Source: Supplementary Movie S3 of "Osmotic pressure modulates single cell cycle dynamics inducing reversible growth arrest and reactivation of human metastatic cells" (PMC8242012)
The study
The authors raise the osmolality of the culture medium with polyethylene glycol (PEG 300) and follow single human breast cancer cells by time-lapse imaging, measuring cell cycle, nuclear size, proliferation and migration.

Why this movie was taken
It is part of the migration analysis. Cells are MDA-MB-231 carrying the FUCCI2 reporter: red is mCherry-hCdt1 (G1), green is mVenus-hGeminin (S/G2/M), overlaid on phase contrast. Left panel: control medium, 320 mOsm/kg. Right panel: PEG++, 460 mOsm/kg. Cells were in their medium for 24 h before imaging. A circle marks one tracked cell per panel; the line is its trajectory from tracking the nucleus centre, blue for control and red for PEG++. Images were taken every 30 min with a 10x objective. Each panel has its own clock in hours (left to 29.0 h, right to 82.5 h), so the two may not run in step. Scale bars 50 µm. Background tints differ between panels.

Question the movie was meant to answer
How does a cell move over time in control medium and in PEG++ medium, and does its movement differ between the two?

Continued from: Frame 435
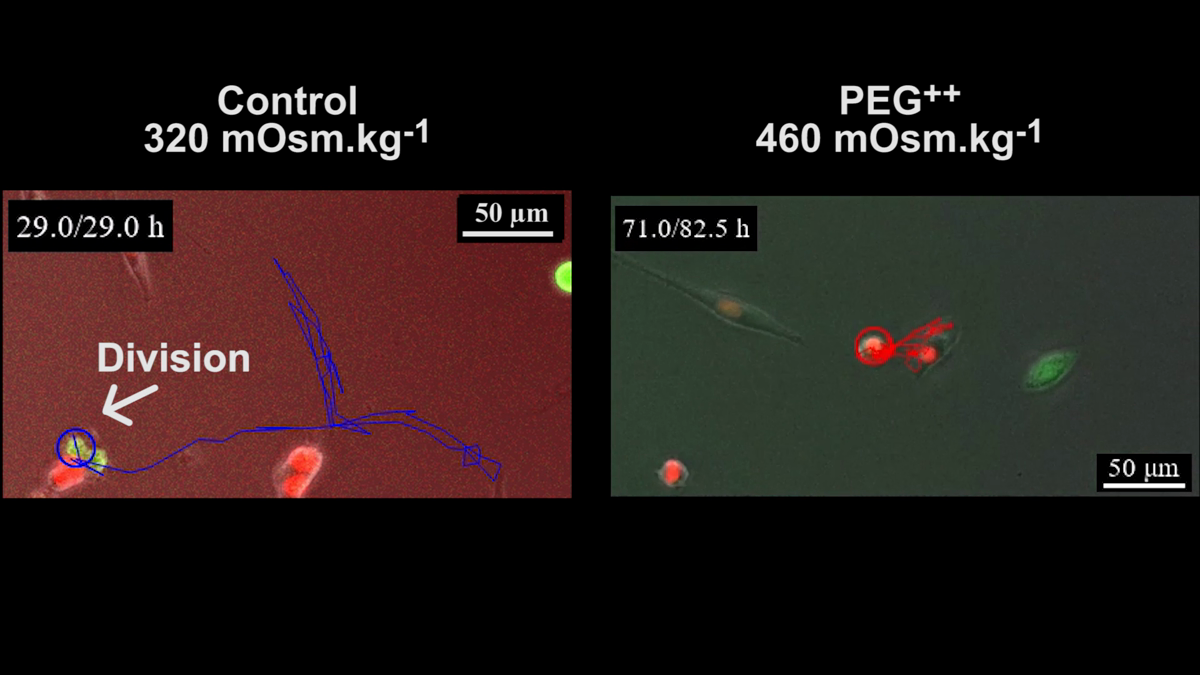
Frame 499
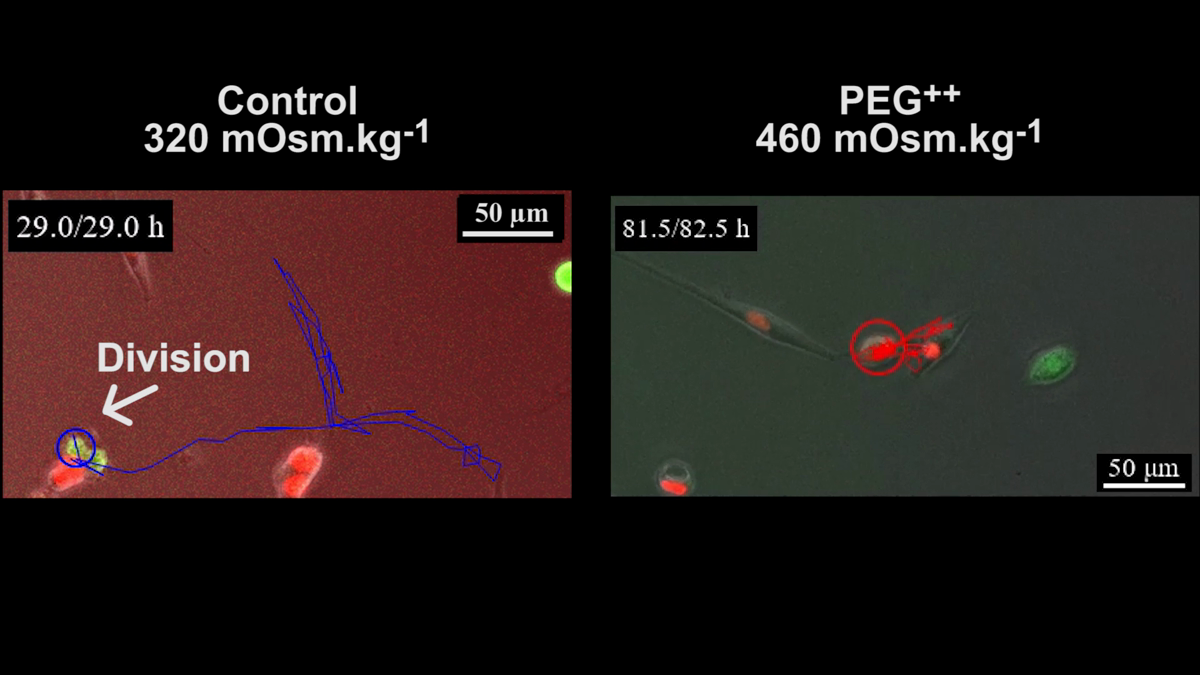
The PEG++ daughter starts to respread without gaining ground: from about 74.5 h it puts out a short, ragged protrusion on the side away from its sister, yet its tracked position shifts only a few micrometres in 10.5 h. Actin-driven protrusion is probably still possible, but new adhesions seem not to mature enough to pull the nucleus forward. Both sisters keep hCdt1 with no clear hGeminin gain, so apparent G1 now exceeds 80 h, probably a sustained arrest rather than a merely slow G1. The whole track spans roughly 65 µm, against about 240 µm for the control cell in 29 h.

The spindle-shaped neighbour does generate traction: its nucleus moves back and forth, with a net advance of nearly 20 µm, and its leading tip comes close to the tracked daughter. Its hGeminin has now almost gone and hCdt1 dominates, completing a change that took about 25 h and placing it in G1. The hGeminin-channel cell barely moves, but its signal is higher still, which fits a cell held in S or G2. The rounded hCdt1 cell's nucleus becomes displaced to one side of a pale body, possibly by a vacuole or bleb, which hints at stress.

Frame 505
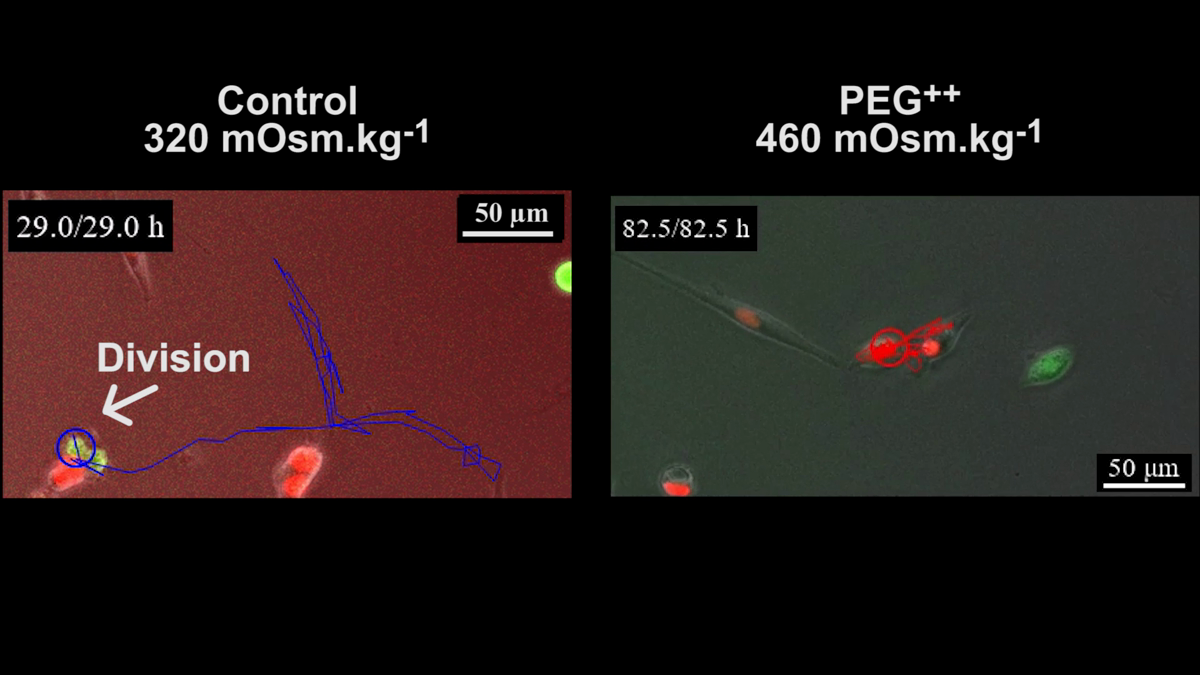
The PEG++ daughter ends the record undivided and still exploring locally. In the last hour its rounded body flattens and lengthens, so respreading continues, but its tracked position slips only about 5 µm back toward its sister. That fits protrusion without a stable front to give it direction, although so small a shift could also be nuclear repositioning. The sister keeps clear hCdt1; the track now covers much of the daughter's nucleus, so her G1 reading rests mainly on earlier frames. The spindle-shaped neighbour's nucleus also backs up about 5 µm, another small reversal.

Overall, the control cell ranges widely and divides by 29 h, whereas this PEG++ cell stays near its birthplace for 82.5 h without dividing. Because it was born in PEG++ medium, the block appears to act after mitosis, in G1. Osmotic water loss and crowding probably favour this quiescent-like state, but the more mobile PEG++ neighbours show that one track cannot establish how the population behaves.

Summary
MDA-MB-231 cells crawl by coupling protrusion and adhesion at the front to contraction at the rear, while FUCCI2 reports cell cycle phase. In control medium, the tracked cell divides within the first hour. Its daughter builds up hCdt1 by about 4 h and shuttles back and forth. It gains hGeminin from about 12.5 h and loses hCdt1 by about 20 h, as expected on entering S phase, and crawls throughout. It makes a long run at 23.5-26.5 h, rounds up at 28.5 h and divides at 29 h.

In PEG++, hGeminin drops at division, so mitotic exit proceeds, but one sister keeps visible hGeminin until about 11-14 h. Both then stay hCdt1-positive, and the tracked daughter shows no clear hGeminin gain or division through 82.5 h, which suggests G1 arrest. It stays mostly compact beside its sister, moving in short, reversing bursts (32-36 h, 43-49 h), then changing place little; it respreads from about 74.5 h. Water loss and crowding probably favour arrest and poor polarisation, but the movie does not show the mechanism.

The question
The movie answers clearly for these two cells, but only partly for the conditions. The control daughter ranges over about 240 µm in 29 h at about 33 µm/h along its path, with reversals and one persistent run. In the same 29 h the PEG++ track spans about 40 µm at about 6 µm/h; over 82.5 h it spans about 65 µm at about 8 µm/h. PEG++ movement is thus slowed several-fold but not abolished, and what it has lacks sustained direction. The difference is already plain at 22.5 h, and the 29.0 h control and 82.5 h PEG++ end frames confirm it. The PEG++ identity is uncertain while the sisters overlap before 7.5 h and at a nearly 50 µm jump at 48.5-49 h, but either sister stays in the same small area. With one track each, a touching sister and more mobile PEG++ neighbours, the movie cannot establish a population effect. Elsewhere, MDA-MB-231 clusters under PEG 300 (up to 2.5%) showed no change in migration (PMC8358034), so dose, duration and cell contact may matter.

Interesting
1. Both PEG++ sisters stay hCdt1-positive to late in the record. They may have inherited an arrest decision from their mother, or share a local environment. In glucose-starved RPE1 cells, daughters inherit p21 and become quiescent (PMC10359942), but that work implicates p53, so it may not transfer to this line. Confidence is moderate for the arrest and low for inheritance. Compare many sister and unrelated pairs, stain for p27, p21 and phospho-Rb, and restore normal osmolality to test reversibility.

2. Another PEG++ cell rounds from about 20 to 30 h, respreads without visible division, and keeps hGeminin-channel signal that strengthens late, without hCdt1. This could be reversible detachment, antephase retreat or S/G2 arrest; slippage fits less well, and autofluorescence or poor hCdt1 expression could mislead. A spindle-shaped neighbour instead changes from hGeminin to hCdt1 over about 25 h with no division in view. PEG++ may therefore hold cells at different points of the cycle. Confidence is low. Image a histone marker and measure DNA content.

3. In control, an hCdt1-positive cell with two nuclei meets an hGeminin-rich cell at 10 h; its nuclei gain hGeminin within half an hour, and all three nuclei are hCdt1-dominated by 14 h. Fusion, with APC/C from the G1 partner clearing hGeminin, fits best; overlap is not excluded. Confidence is moderate. Test with a membrane marker and two differently labelled populations.

4. The control daughter retraces its own paths (22.5 h frame). It may follow matrix or membrane residue it deposited, or simply flip polarity along a fixed axis. Confidence is high for the retracing and low for the cause. Label fibronectin, compare fresh with pre-crawled substrate, and test against simulated random reversals.

